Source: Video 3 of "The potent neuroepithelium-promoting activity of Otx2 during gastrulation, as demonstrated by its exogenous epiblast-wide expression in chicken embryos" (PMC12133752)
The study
The authors express the transcription factor Otx2 throughout the epiblast of cultured chicken embryos, including regions where it is normally absent or low, and follow development by live imaging, RNA-seq and immunostaining.

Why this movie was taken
Other embryos were electroporated earlier, at stage 4/5 (about 19 h of incubation); this one tests a later supply. It was electroporated at stage 6 (about 24 h) with pCAGGS-mOtx2 (mouse Otx2) and pCAGGS-EGFP. Green is EGFP, marking electroporated epiblast cells and their descendants; it does not report Otx2 itself. Single panel, EVOS M5000, 2x objective, one frame per 10 min; 108 frames, about 18 h. No clock or scale bar is visible. EGFP brightens with time, and later frames lose detail through halation. Frames were shifted and rotated to hold the head position and embryo axis fixed, which probably explains the black corners; the magenta line is not explained, but probably marks that axis.

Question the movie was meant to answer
When Otx2 is supplied at this later stage, how do labelled cells move, and how does the embryo's shape change over time along its head-to-trunk axis?

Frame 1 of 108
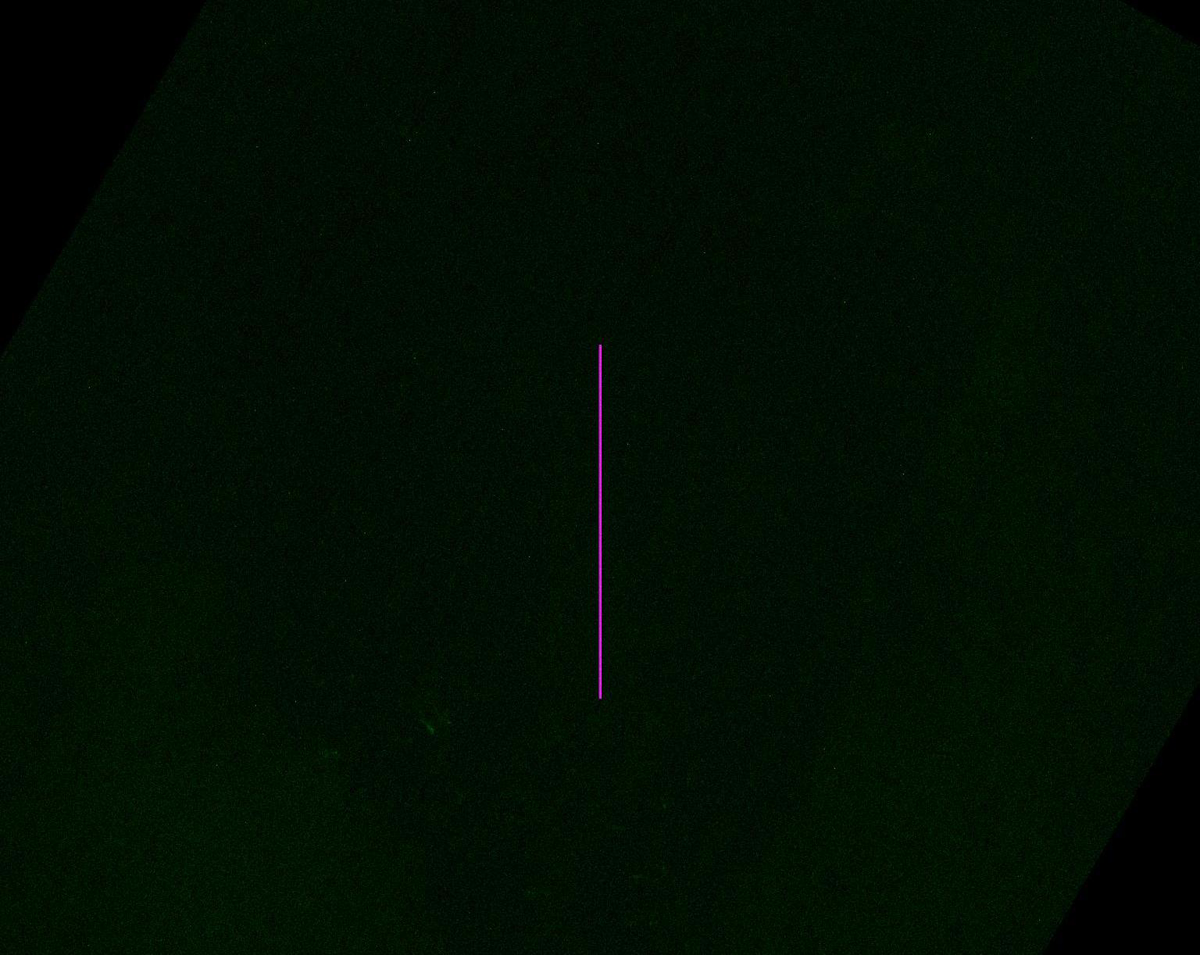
The system is a chicken embryo at about stage 6, a flat epithelial disc whose head and trunk are still being laid out. At this stage in normal embryos, Hensen's node is regressing and leaving notochord precursors in its wake. The overlying epiblast narrows and lengthens by convergent extension to form the neural plate, while cells still ingress through the primitive streak to supply trunk mesoderm. Otx2 is by now largely confined to the anterior epiblast, the prospective forebrain and midbrain, and is low or absent in the prospective hindbrain and trunk. Forcing it into those posterior cells tests whether an anterior factor changes how they move, and so whether the axis can still elongate. Electroporating at stage 6 asks whether cells remain susceptible after axis formation has begun.

At the start, the epiblast has made almost no detectable EGFP, as expected while the plasmids are only beginning to be transcribed and EGFP matures. A darker central territory narrows toward the tail between brighter flanks. This is probably the thin area pellucida bordered by autofluorescent, yolk-rich area opaca, so the flanks should not be read as electroporated tissue. A tiny bright cluster beside the posterior midline could be early expressing cells or debris. Neither embryo shape nor cell movement can yet be judged.

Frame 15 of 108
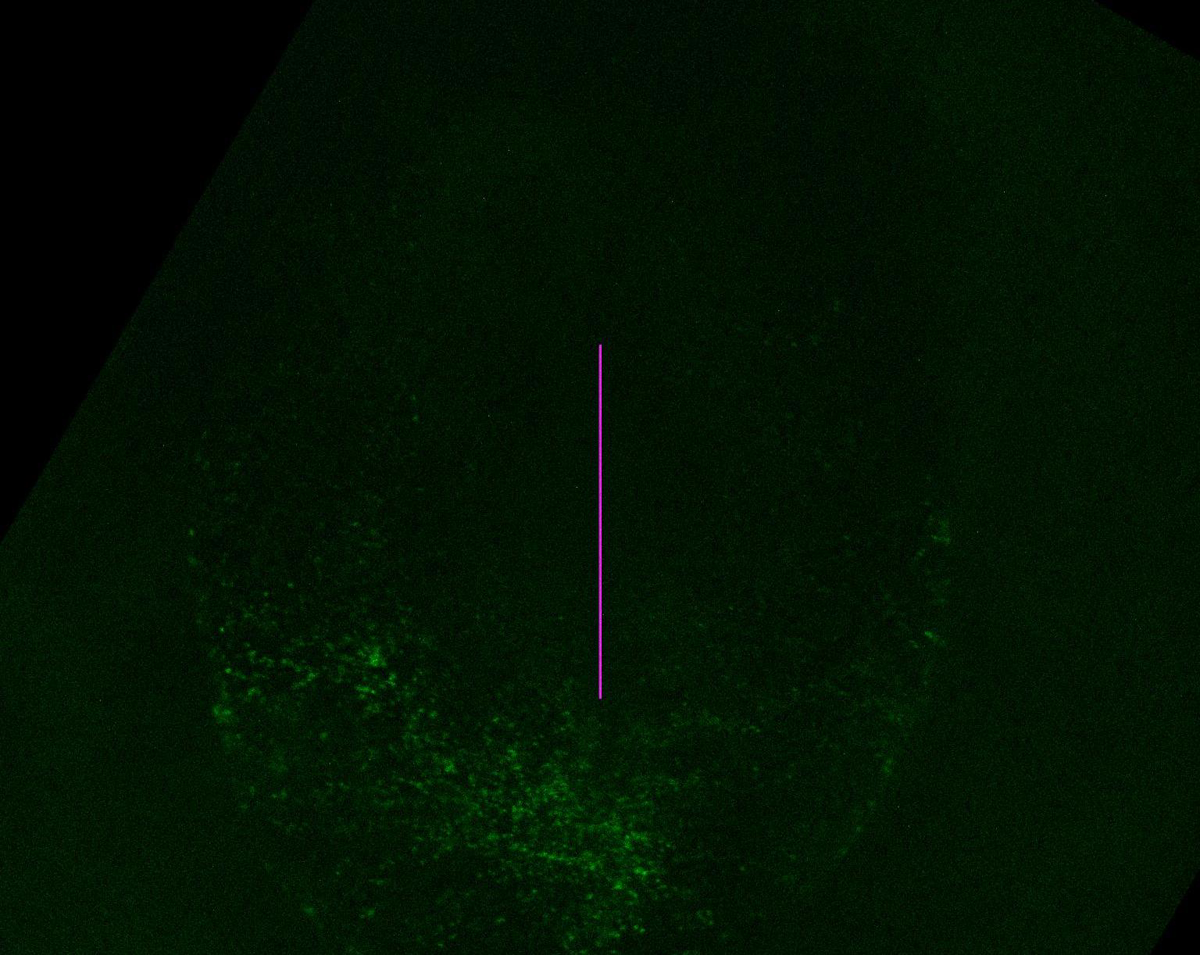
The posterior epiblast has switched on the transgenes. Within about 2 h 20 min, EGFP goes from nearly undetectable to a dense mosaic of bright cells, strongest around the posterior midline and out along one flank. Few cells near the head are labelled, so this embryo mainly tests posterior tissue, where endogenous Otx2 is normally low. The steady brightening in place reflects EGFP accumulating, so the growing patch is not evidence of migration. Most of these cells probably also carry the Otx2 plasmid, but its protein is not seen.

The cluster noted earlier persists among newly expressing neighbours, so it was probably expressing cells rather than debris. It drifts outward and slightly headward, and labelled cells at the margin also move outward, further on that flank than on the other, so the posterior area pellucida is widening, probably through normal expansion in culture. Cells at the posterior midline do the opposite along the axis: they slip slightly tailward while the densely labelled flank goes headward. Realignment cannot produce opposite motions at once, so this is probably the start of axial extension around the regressing streak. Convergence on the midline is slight at most. A faint arch toward the head is probably the forming head fold.

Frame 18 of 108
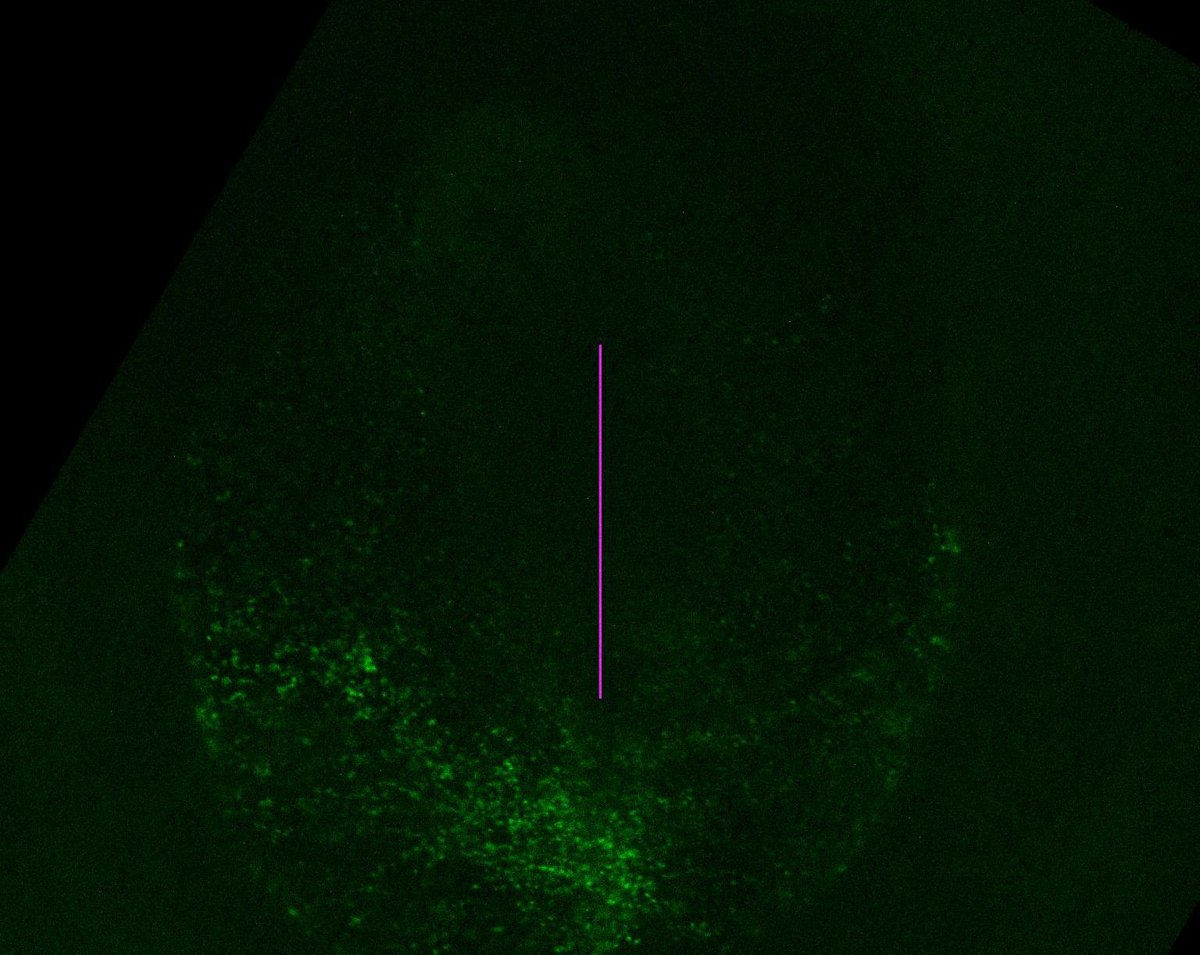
The posterior epiblast is still building up EGFP, and the mosaic fills in where cells already lie: the patch around the posterior midline becomes denser, and the sparser flank now shows a band of labelled cells from that patch to the margin. Scattered expressing cells also appear further forward, including beside the head fold, so the late Otx2 supply probably reaches some anterior cells too.

The embryo's axis begins to lengthen visibly. Cells at the posterior midline move tailward by about 2% of their distance from the head tip in 30 min, two to three times as far as most flank cells, while the head fold hardly moves. Those just beside the midline on the sparser side also draw slightly inward. Tailward flow with some inward flow is what convergent extension and streak regression would produce, so Otx2 has not blocked it at this point, although the plasmid's protein may only be starting to accumulate.

The area pellucida keeps widening: labelled cells at both margins shift outward, more on the dense side, and the bright cluster midway moves less. That gradient suggests a stretching sheet rather than cells migrating individually, probably pulled by the spreading area opaca. The cluster's earlier headward drift does not continue. The head fold arch is clearer, consistent with its continuing to form.

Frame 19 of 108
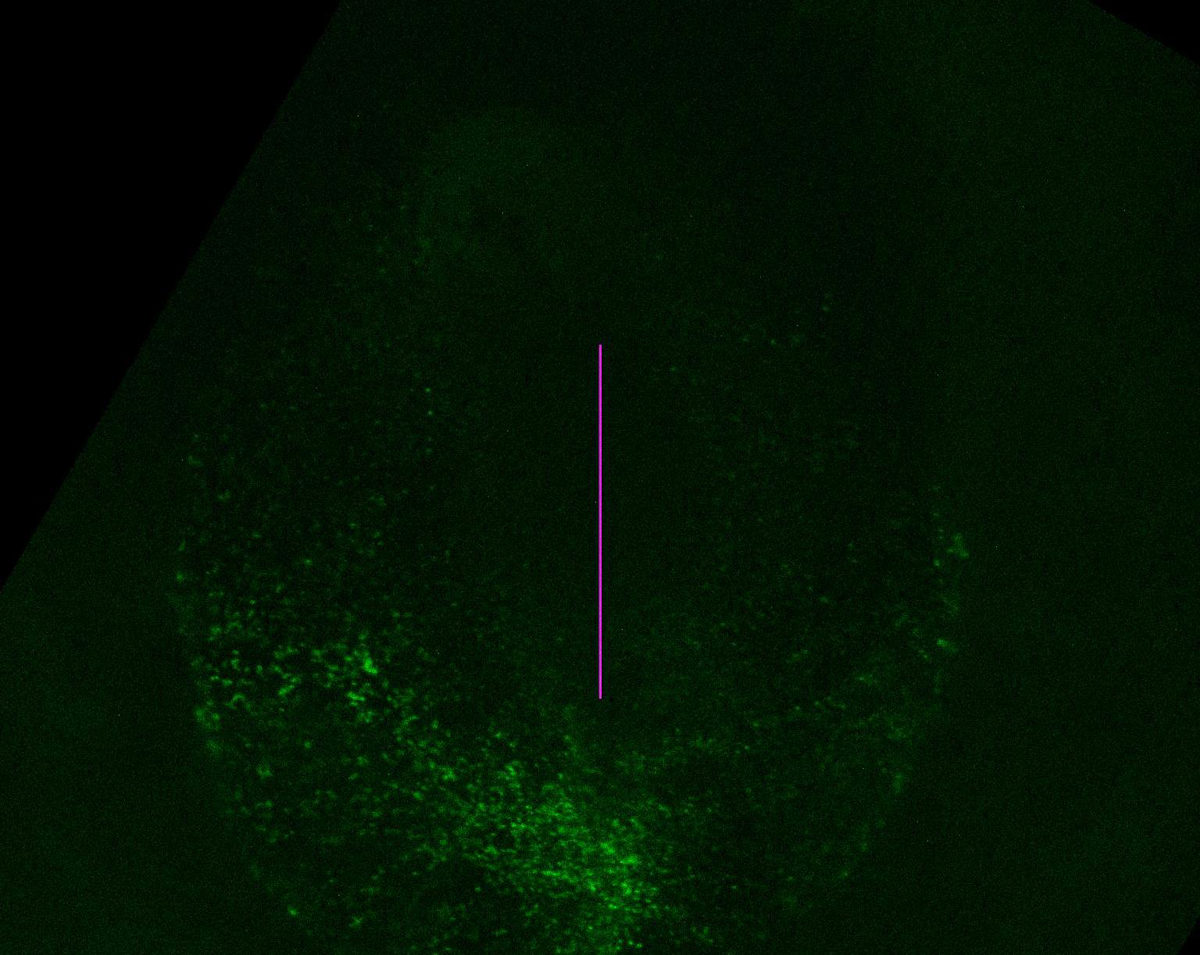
The posterior epiblast behaves as a coherent sheet over these 10 min, with little visible change. The bright cluster midway out on the flank, the trail of cells leading from it to the midline and the dense posterior patch keep nearly the same arrangement. The whole labelled field shifts slightly tailward, head fold included, which is probably residual alignment error, but cells at the posterior midline shift about twice as far as the head fold or the flank cluster. The small excess fits the tailward midline flow already under way, although a single interval could not establish it alone. Widening cannot be resolved over one interval.

The preserved pattern fits cells still held in an epithelium, with no mass scattering or rapid rearrangement of the labelled population. The posterior patch looks marginally hazier, perhaps from continuing EGFP accumulation, but a change this small is not secure.

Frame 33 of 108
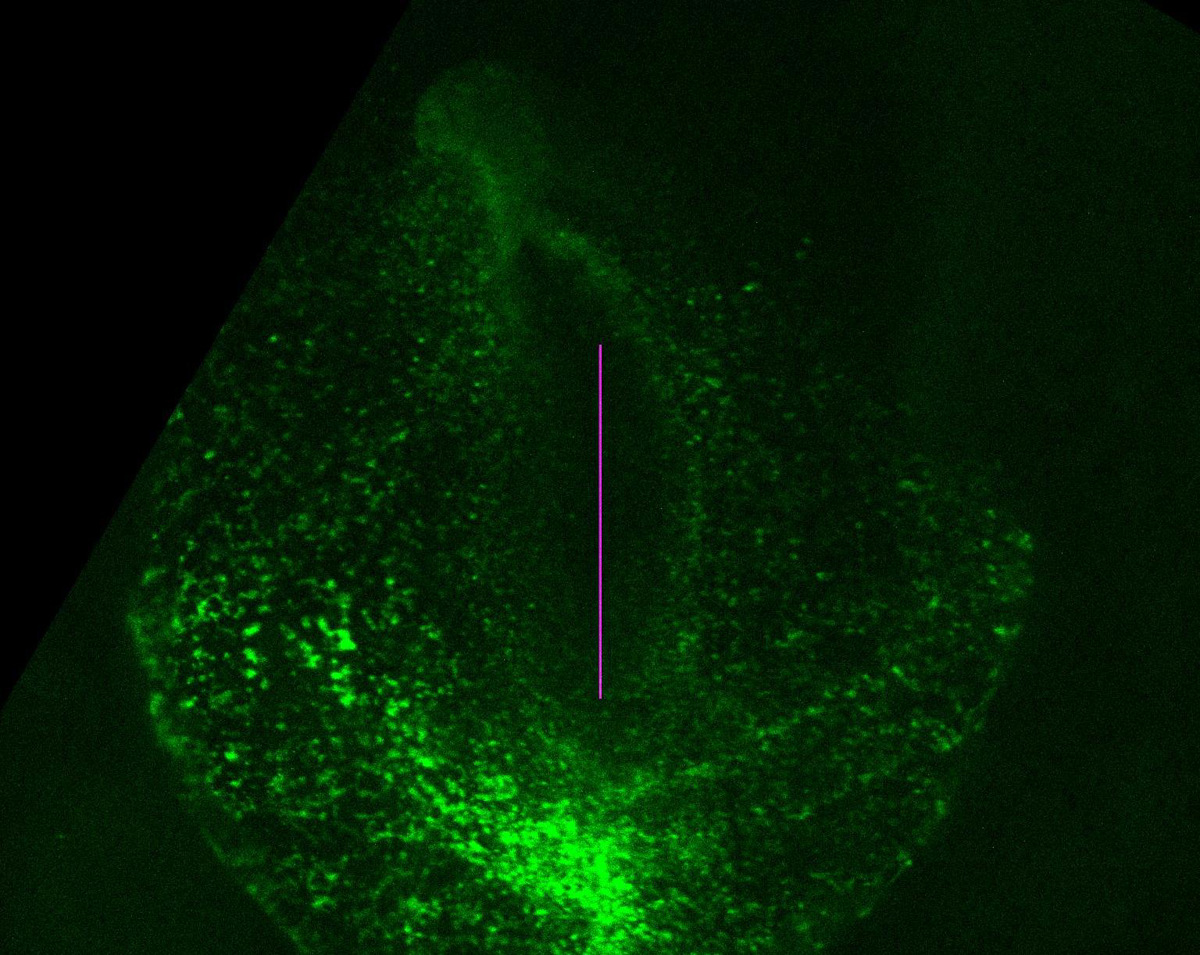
The trunk is converging and extending while the head takes on three-dimensional form. Over 2 h 20 min the shallow arch narrows into a rounded, sharp-edged head that projects forward. Behind it, two ridges come to meet at an apex and splay apart tailward; they are probably neural folds rising and approaching each other, though the rim of the forming foregut could look similar.

Labelled cells on both sides of the sparsely labelled central strip, probably neural plate, move toward the midline. Their separation falls by about 30% in the anterior trunk, nearly 20% halfway along and only about 10% near the posterior patch. Those anterior cells travel headward at the same time, while the posterior midline cells move tailward, so the stretch of trunk between them lengthens by roughly a quarter. Normal spinal cord precursors also converge and then stream posteriorly along the midline (PMC10884098), so late Otx2 has not blocked that pattern here. The tailward movement is slower in the second half of the interval, which may be the first sign that posterior extension is weakening.

The posterior area pellucida meanwhile widens by roughly 15%, and the bright flank cluster drifts outward and slightly headward while keeping its neighbours, consistent with a stretching epithelium. Labelled cells now line both flanks up to the head, so the early view that this mainly tests posterior tissue was too narrow; those cells probably just reached detectable EGFP later.

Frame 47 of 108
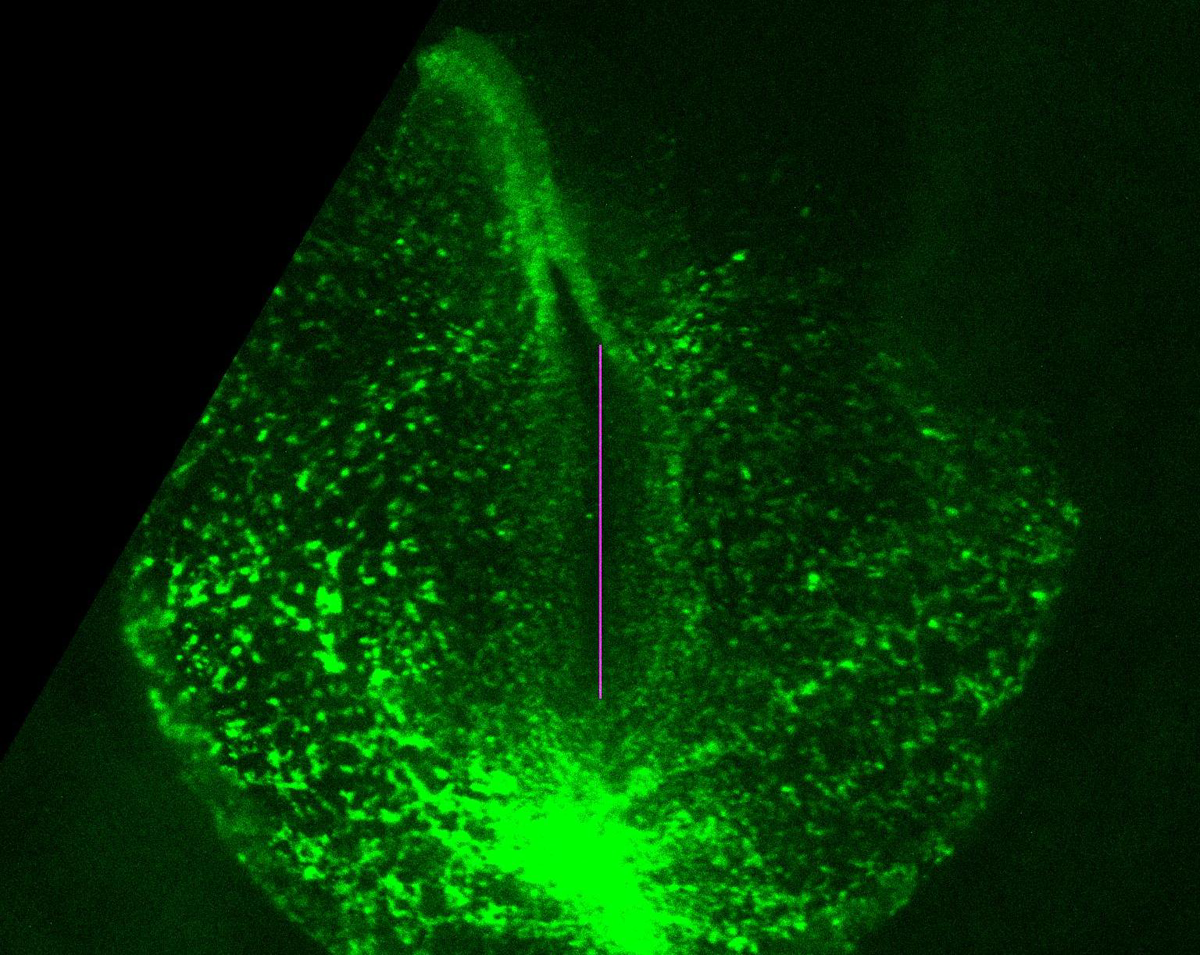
The neural plate is now folding up just behind the head. The two ridges there draw together from a wide fork to a narrow slit, their meeting point shifts tailward, and the head ahead of it lengthens into a slim, bent rod. The ridges run back into labelled bands along the plate, which favours neural folds over a foregut rim. The rod probably brightens because EGFP accumulates and folded layers overlap.

Cells beside the trunk plate keep converging, by a little over 20% in the anterior trunk and much less near the posterior patch. Such a head-to-tail lag is normal in chick, so it does not by itself reveal an Otx2 effect. Extension, however, is weakening at its posterior end: the cells at the front of the patch, which had been moving tailward, now almost stop, and those deeper in it edge slightly headward. The trunk still lengthens by about an eighth, but mostly because anterior cells travel headward. Saturation increasingly hides rearrangement inside the patch.

The area pellucida widens more slowly, by about 4-7%, almost entirely on one side. Flank cells drift headward faster than the patch, keeping their neighbours, consistent with sheet-like flow.

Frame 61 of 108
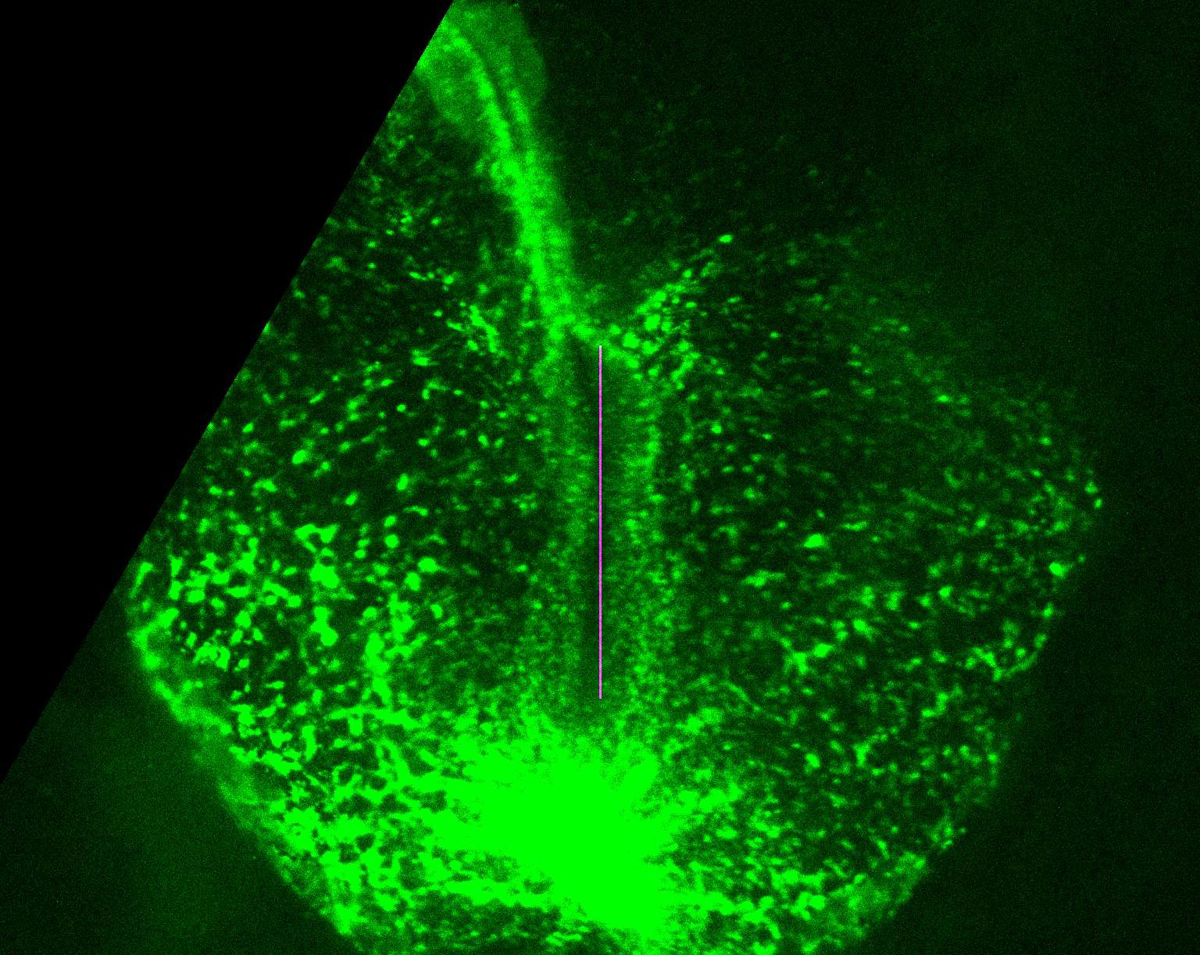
The embryo's neural folds appear to finish meeting behind the head, and the trunk plate keeps narrowing. The slit closes early, within about 50 min. Afterward the closed rod shows two parallel bright lines, probably the walls of a neural tube, inside a broader, dimmer front end that may be swelling brain or surrounding head ectoderm. The head also extends beyond the field, so its full length is lost.

In the trunk, the labelled bands flanking the midline move together by roughly 40% halfway along and hardly at all at the edge of the posterior patch, sharpening as they go. Folding and continuing convergence probably both contribute, so late Otx2 has not abolished trunk narrowing here.

Lengthening continues to fade: the trunk between neck and patch gains less than a tenth. Unsaturated cells around the patch now drift headward by more than half as much as the flanks do, so most of the headward shift is probably shared by the whole embryo or comes from realignment, and the tail end is not extending. The flanks barely widen, and their cells keep the same neighbours. The patch's apparent spread is largely halation.

